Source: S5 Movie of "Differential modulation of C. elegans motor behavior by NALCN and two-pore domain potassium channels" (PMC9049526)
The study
The authors use genetics and behavioural tests in the nematode C. elegans to ask how two-pore domain potassium channels (K2Ps, encoded by twk genes), which let potassium leak out of cells, and the NALCN channel, which lets sodium and other cations in, influence locomotion and body posture.

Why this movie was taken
It belongs to a survey of twk genes reported to be expressed in neurons of the motor circuit, in which CRISPR/Cas9 was used to make presumptive loss-of-function (lf) mutants. It shows a twk-2(lf) animal and is labelled as the forward-locomotion recording. In the paper's assays, young adults were tested on agar (NGM) plates with a thin bacterial lawn, and forward movement was triggered by gently touching the tail with a worm pick; whether the touch is included in this clip is not stated. Single panel, no fluorescent marker. Frame interval, real duration and scale are not given. A wild-type forward recording is a separate movie.

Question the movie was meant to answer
What are the body posture and locomotion of a worm lacking twk-2 function?

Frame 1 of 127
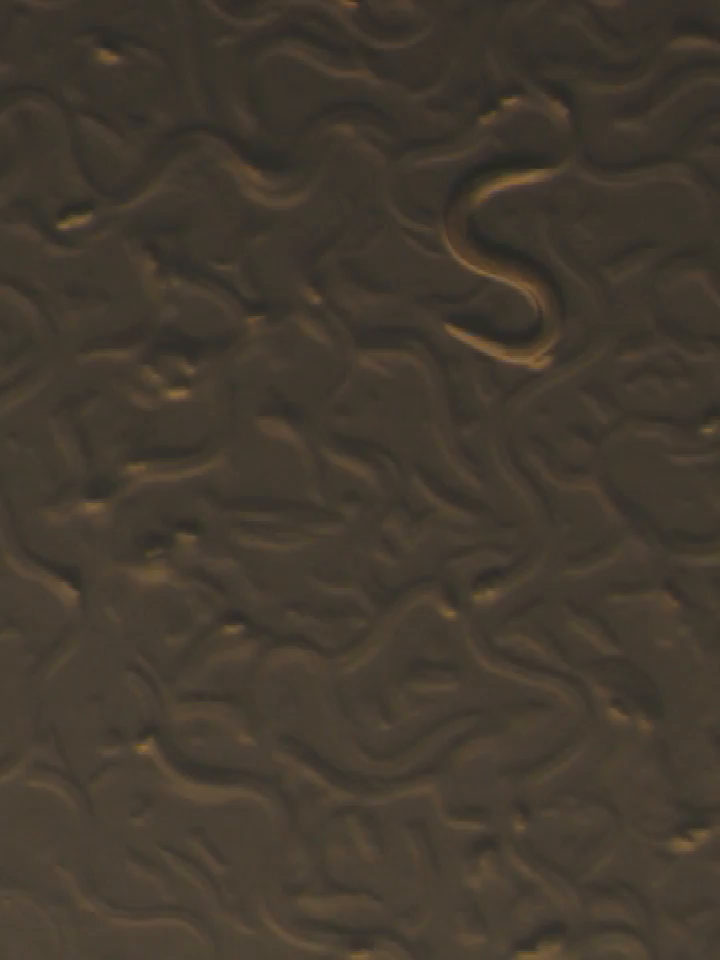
The animal is an adult-sized C. elegans lying on its side on agar, and its posture is the readout of its motor circuit. Normally, premotor interneurons (AVB for forward, AVA for backward) drive cord motor neurons: cholinergic B-type cells contract muscle during forward movement, A-type during reversal, while GABAergic D cells relax the opposite side. Alternating dorsal and ventral contraction makes a wave that, in forward crawling, passes from head to tail, and the film of water on the agar turns it into thrust. K2P channels leak potassium out and hold neurons near rest, opposing the sodium leak through NALCN. Losing TWK-2 could therefore make cells that express it more excitable, with deeper bends, stalling or altered direction, or change little if other channels compensate.

At this moment the mutant holds a smooth S, with two strong opposite bends along the body, so muscle on both sides can still contract in the alternating pattern of a crawling wave. It is neither rigidly straight nor coiled. The bends look fairly deep, but one still posture cannot establish exaggerated bending. One end seems to taper more finely and is probably the tail; motion must confirm this. The sinuous grooves around it are tracks left by earlier crawling, not necessarily its own.

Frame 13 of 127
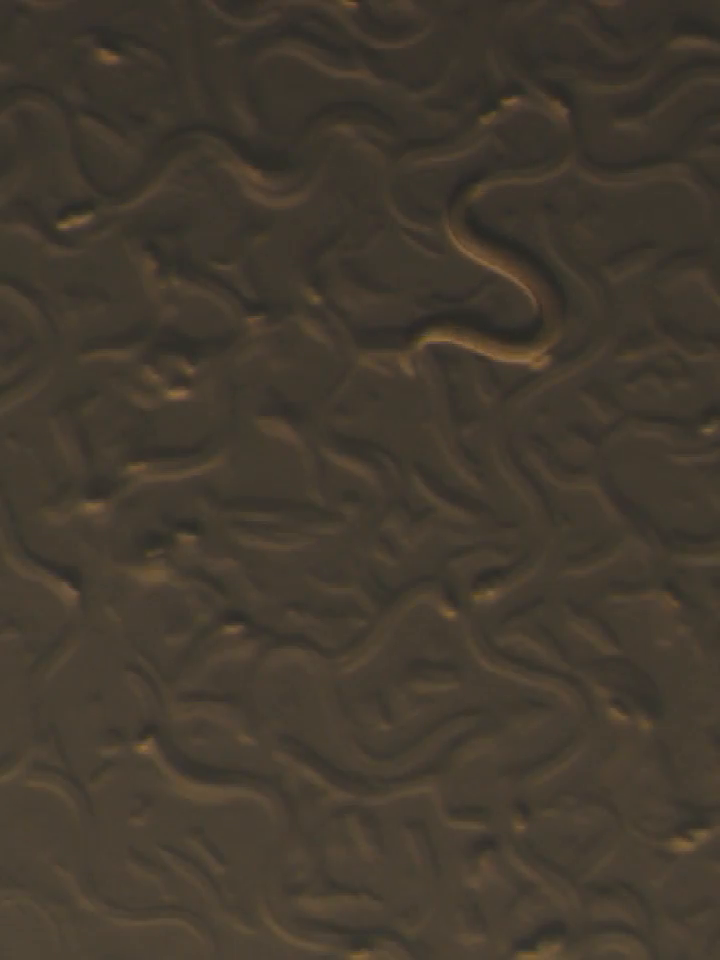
The mutant is crawling forward, so its forward circuit can start and propagate a wave without TWK-2. The end nearest the deeper, hooked bend leads, swinging across and then, from about frame 9, flexing to the opposite side to begin a new bend, while the tapered end slides out of its groove. This supports the tapered end being the tail and shows that at least this groove is the worm's own.

The two existing bends stay almost fixed on the agar as the body slides through them. Relative to the animal, the contraction wave therefore travels from head to tail with little slip, as expected when B-type motor neurons pass bending rearward, partly by sensing the bend in front (PMC8560089), and D cells relax the opposing muscle.

The first five frames are one held image, so their stillness says nothing about the animal; from frame 6 it advances steadily, with no slow start. No pick is visible, so this could be spontaneous or a response to an earlier touch. Bend depth still needs the wild-type comparison.

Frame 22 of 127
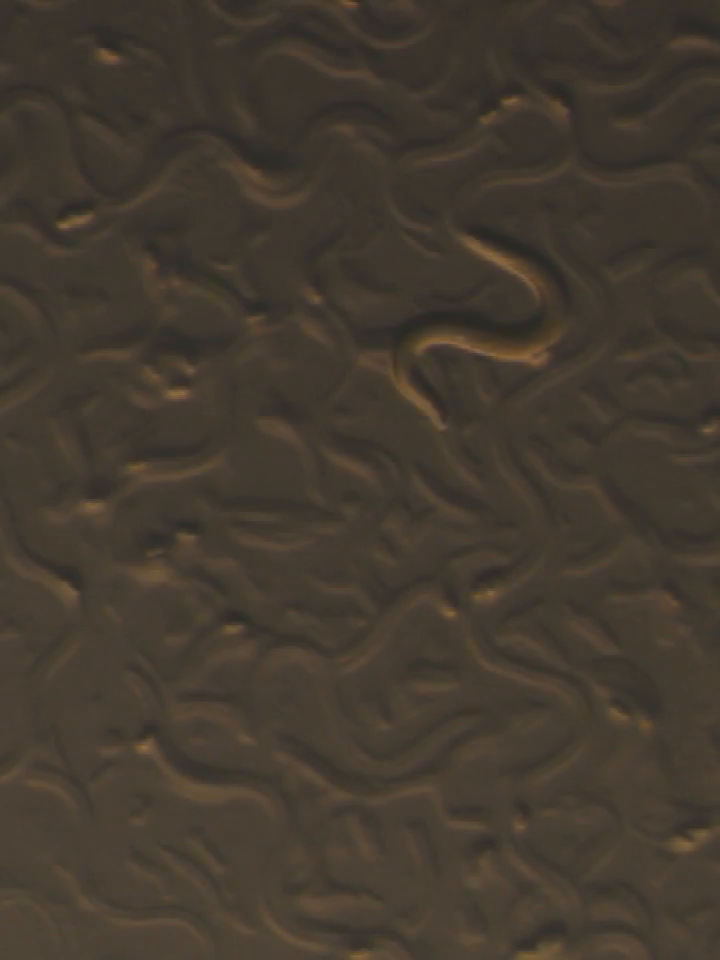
The mutant keeps crawling forward and converts its head swing into a full body bend. The head pushes out of the groove and keeps flexing the same way, so the neck now turns sharply back beneath the body, opposite to the midbody bend. Head motor neurons probably set this turn, with B-type neurons then carrying it into the neck as muscle on the other side relaxes.

The hindmost bend has meanwhile run off the tail, which slips out and leaves that groove empty. The midbody bend stays in place on the agar but now lies in the posterior half of the animal. One bend leaving at the tail as another forms at the head indicates that propagation reaches the whole body without TWK-2, with no stall or reversal here. The new turn is steep, but one steering bend could be deep in any worm, so exaggerated bending remains unproven.

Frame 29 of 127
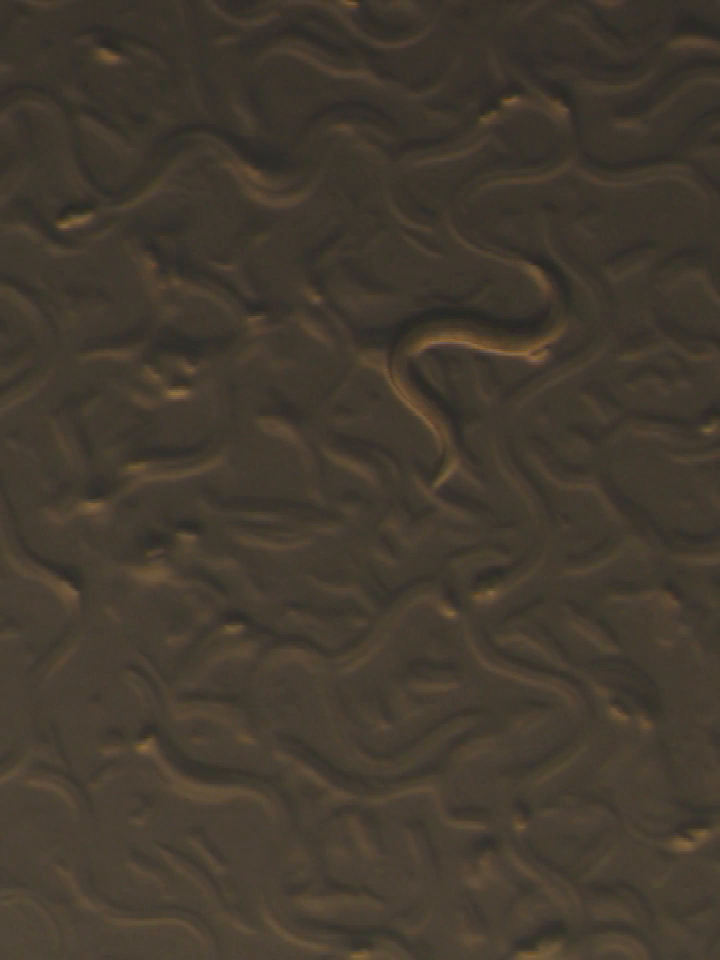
The mutant ends one head bend and starts the opposite one, so the alternation that generates the wave works at its source without TWK-2. The head first pushes ahead in line with the neck, then, late in the interval, flexes sharply to the other side. The steep turn noted earlier therefore did not tighten into a coil. In other work, head motor neurons such as SMD and RMD, with RME limiting each swing, control this switch, and stretch feedback probably helps time it; loss of this leak channel has not visibly locked one side in contraction.

The neck bend stays in place on the agar while the body slides through it, so it now lies farther back along the animal, and the previous midbody bend has reached the tail. The tail follows the same path, leaving more empty groove behind it. Advance is steady, with no slip or pause, so B-type neurons are probably still relaying each bend rearward.

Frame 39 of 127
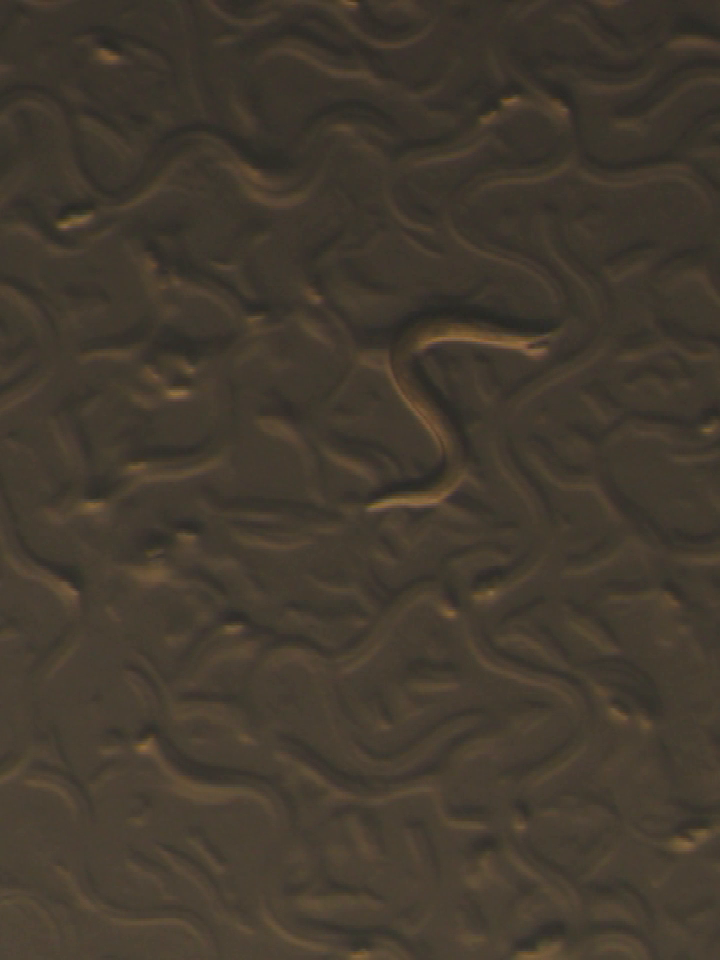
The mutant carries the new head flexion back into a full body bend, completing another alternation of the forward wave without TWK-2. The head first turns sharply across the line of the neck, then drives ahead, leaving a fixed corner on the agar that the neck now fills. This bend is opposite to the one behind it, so anterior muscle has switched its contracting side, probably with B-type neurons driving the new inner side and D cells relaxing the outer.

The older bend also stays in place while the body threads through it, and the hindmost bend has run off the tail, which is now nearly straight as it leaves its groove. By the end the head tip dips slightly back the other way, too little to tell a new swing from a brief easing of this one.

Advance continues without reversal or obvious slip. The neck bend is sharp again: the two main bends turn the body axis through roughly 120 and 140 degrees, against about 60 to 120 degrees in the study's wild-type forward clip. That favours deeper bending in this mutant, but it compares one animal of each on different plates, so it does not show that losing TWK-2 is the cause.

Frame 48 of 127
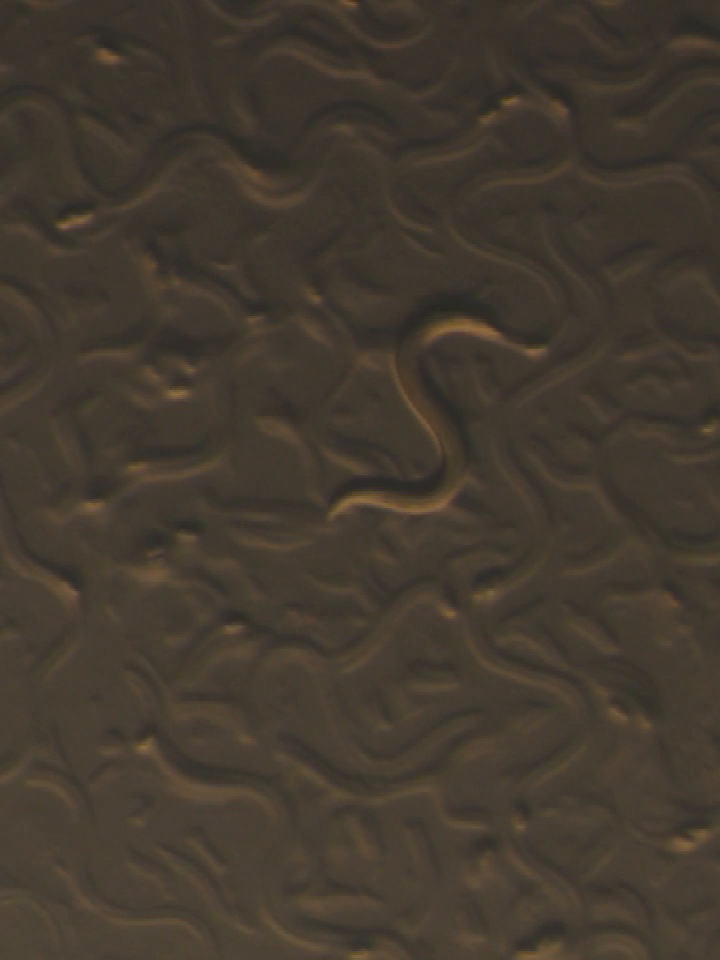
The mutant renews its current head bend, then starts the next swing while the posterior bend spreads into the tail, so rhythm generation at the front and propagation at the back continue together without TWK-2. The head keeps easing slightly until frame 42, then abruptly flexes back the same way at frames 43 to 45. Only from about frame 46 does it curl to the side opposite the neck bend. The earlier dip was therefore a brief relaxation within one bend. Head motor neurons have probably renewed their drive and then switched the contracting side, before B-type neurons carry that change into the neck.

The neck bend stays fixed on the agar as the body threads through it. The nearly straight rear segment becomes arched as the tail draws forward, shifting sideways by about half a body width. This could be local slip or the rear muscles bending, consistent with B-type drive to the contracting side and D-cell relaxation opposite.

Advance is modest, roughly a tenth of a body length, but continuous, without reversal. The bends show no progressive tightening, so nothing here suggests coiling.

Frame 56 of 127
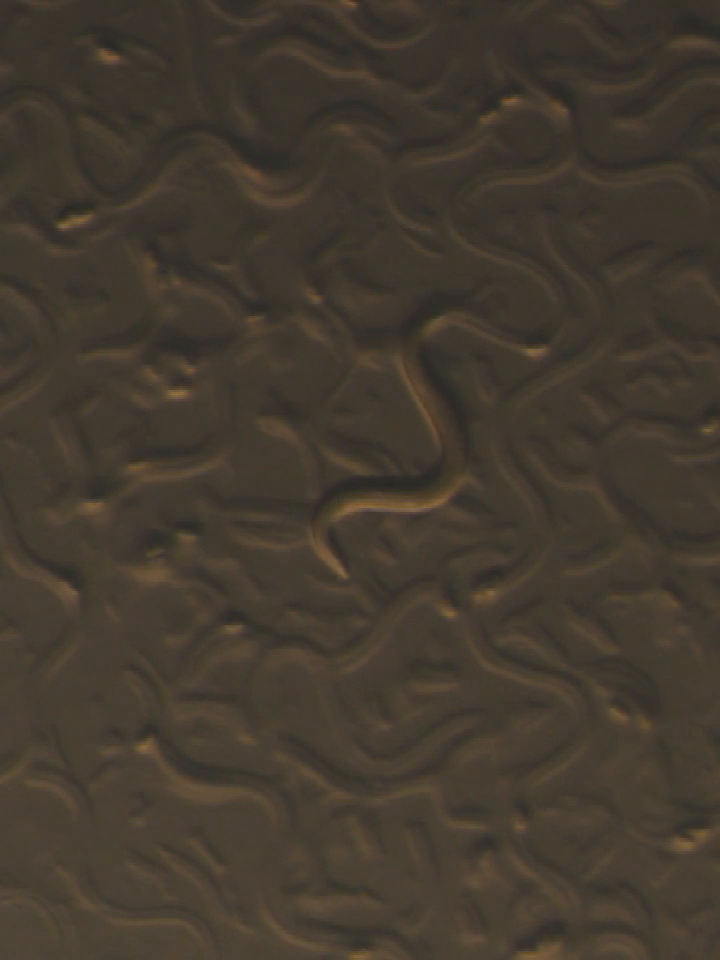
The mutant turns its new head flexion into another full bend, opposite to the midbody bend, so the alternating rhythm keeps running without TWK-2. The head first pushes across the line of the neck, then keeps flexing the same way until its tip angles back beneath the body. Sustained drive to one side of the head and neck muscles probably produces this curve, with D cells relaxing the other side as B-type neurons take it over.

The midbody bend stays fixed on the agar while the body slides through it, so it now lies nearer the tail. The bend behind it also holds its place, apart from shifting inward by less than half a body width. The tail withdraws into this hindmost bend, leaving a thin, empty groove, so traction is good but not perfect. The head advances about a sixth of a body length, more than in the last interval, without pausing or reversing.

Steep bends have now formed in succession to both sides, which argues against a one-sided bias or a single steering turn. They continue the deep bending already suggested by comparison with wild type, though that still rests on one animal of each.

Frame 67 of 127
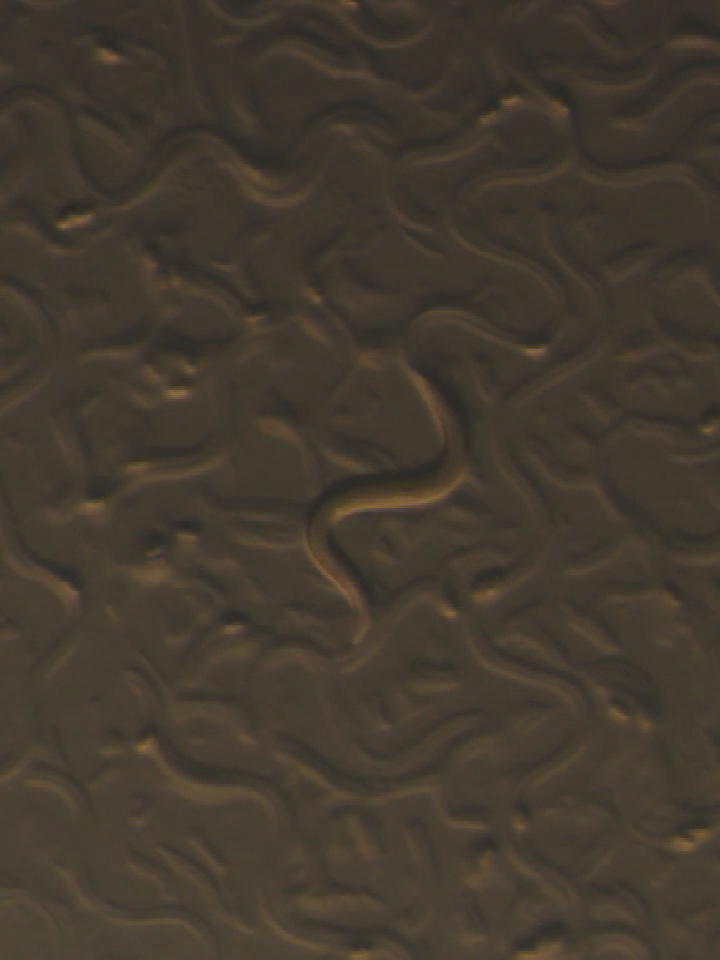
The mutant switches its head flexion again, so the rhythm generator keeps alternating sides without TWK-2. The head first extends the existing neck curve in a nearly straight push, then in the last few frames its tip bends the opposite way. Counting from the switches seen near frames 29 and 48, such reversals come at roughly similar intervals, which suggests a fairly steady rhythm. Head motor neurons probably drive the switch, although the tip is now meeting an old track whose ridge could also help deflect it.

The previous head turn is now an established neck bend, fixed on the agar as the body threads through it, and the former midbody bend lies in the posterior third. The hindmost bend has run off the tail, leaving an empty hooked groove, so the wave is still being relayed along the whole body. The head advances about a sixth of a body length, much as before, with no pause, reversal or coiling.

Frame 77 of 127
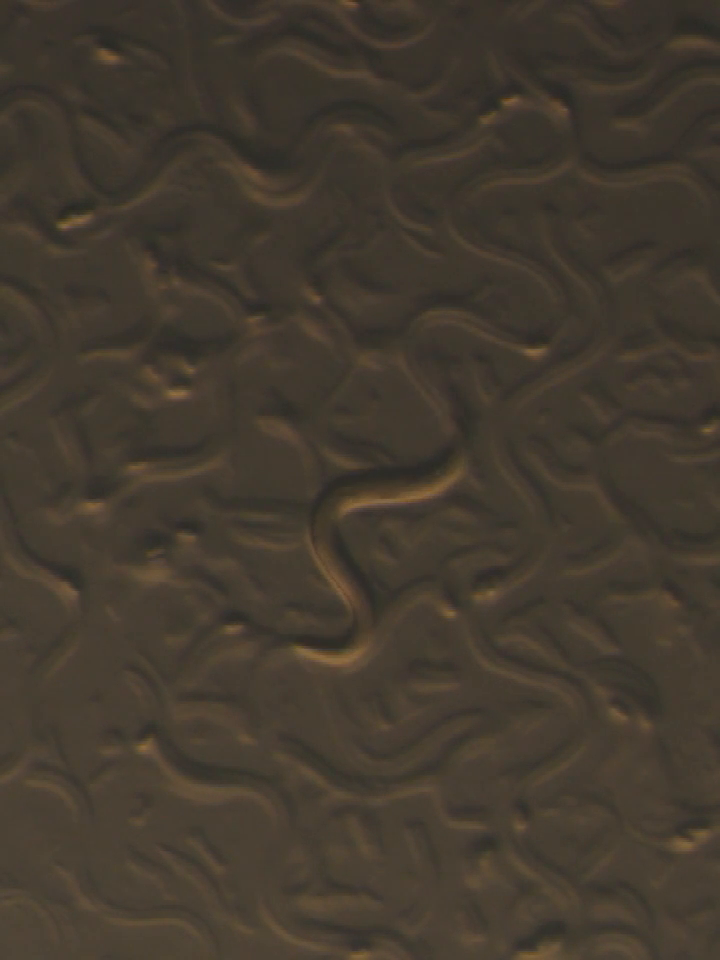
The mutant builds the new head flexion into a full turn opposite to the neck bend, so another alternation reaches the body without TWK-2. The head keeps flexing the same way until its tip lies across the line of the neck and angles slightly back toward the midbody. Head motor neurons probably sustain this drive while B-type neurons begin to take over the curve behind it. The head is now running along an old track, though, so the groove may be guiding it, and this turn is weak evidence for how deeply the animal bends on its own.

The two older bends hold their places on the agar as the body threads through them. The former neck bend now lies at midbody, and the hindmost has almost run off the tail, leaving an empty groove. The worm advances about a fifth of a body length, with no reversal, coiling or visible slip, so propagation along the body remains intact.

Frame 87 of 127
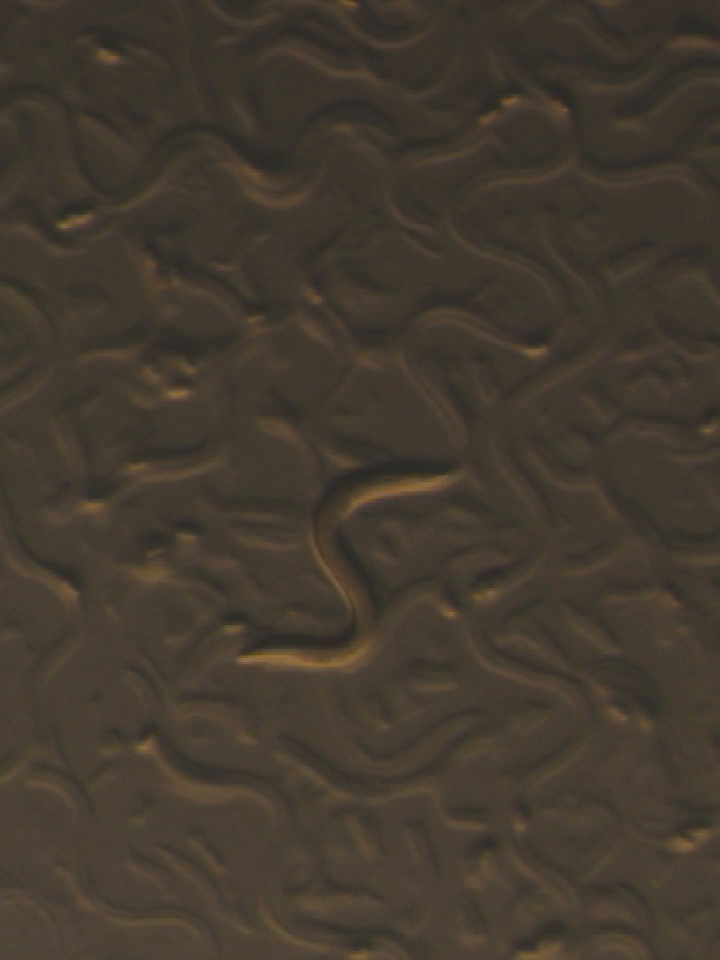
The mutant relaxes its last head turn and is beginning to unbend toward the other side, so side-to-side alternation in the head continues without TWK-2. The tip first points along the old track, then straightens and pushes out below it, ending tilted very slightly the opposite way. Leaving the track weakens my earlier suggestion that the groove was steering the head; head motor neurons are probably switching sides themselves. The timing fits the switches near frames 29, 48 and 67, about 19 frames apart, but this flexion is still too small to confirm.

The neck and midbody bends keep their places on the agar and shift rearward along the animal as it threads through them. The hindmost bend has now run off the tail, which lies nearly straight, so B-type relay and D-cell relaxation probably still reach the rear muscles. The head advances about an eighth of a body length, less than before, without reversal or coiling.

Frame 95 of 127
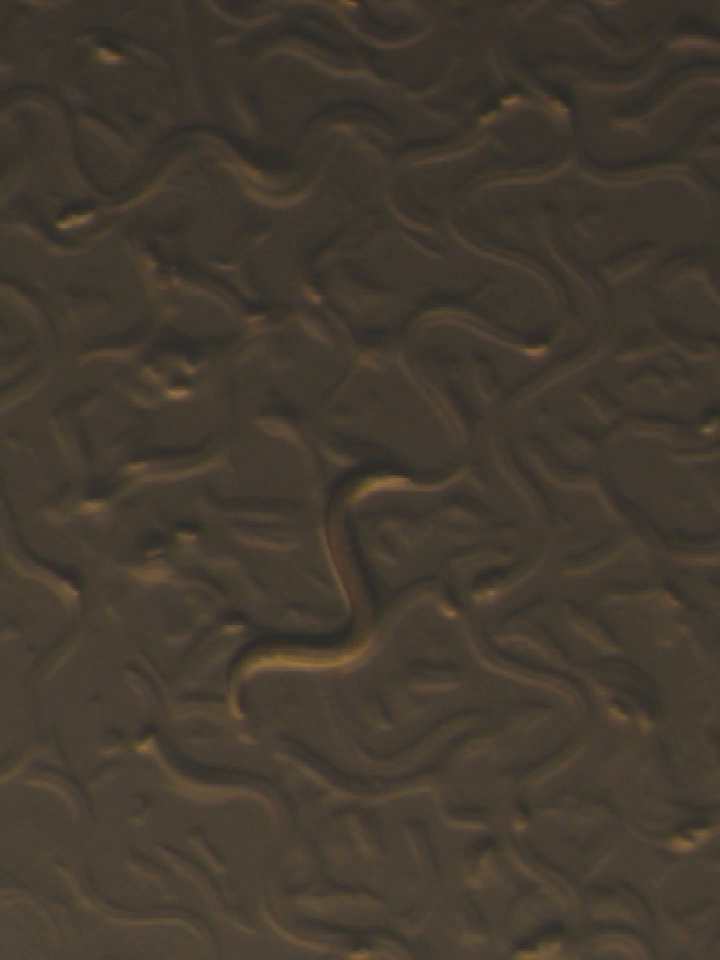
The mutant completes the head switch that was only hinted at before, flexing sharply to the side opposite its neck bend, so alternation continues without TWK-2. The head changes direction quickly at first, by frame 90, then pushes ahead along its new line and finally curls a little farther the same way, leaving a rounded corner that the neck begins to fill. Head motor neurons probably switched near frame 88, about 20 frames after the last switch, which supports the fairly steady rhythm suggested earlier.

The former neck bend keeps its place on the agar and now lies near midbody, while the bend behind it reaches the posterior third and shifts slightly inward, so traction there is good but not perfect. The tail slides out of its groove, advancing roughly an eighth of a body length. B-type relay thus probably continues along the body, with no reversal or coiling. The new turn is steep again, and this time the head is not following the earlier track.

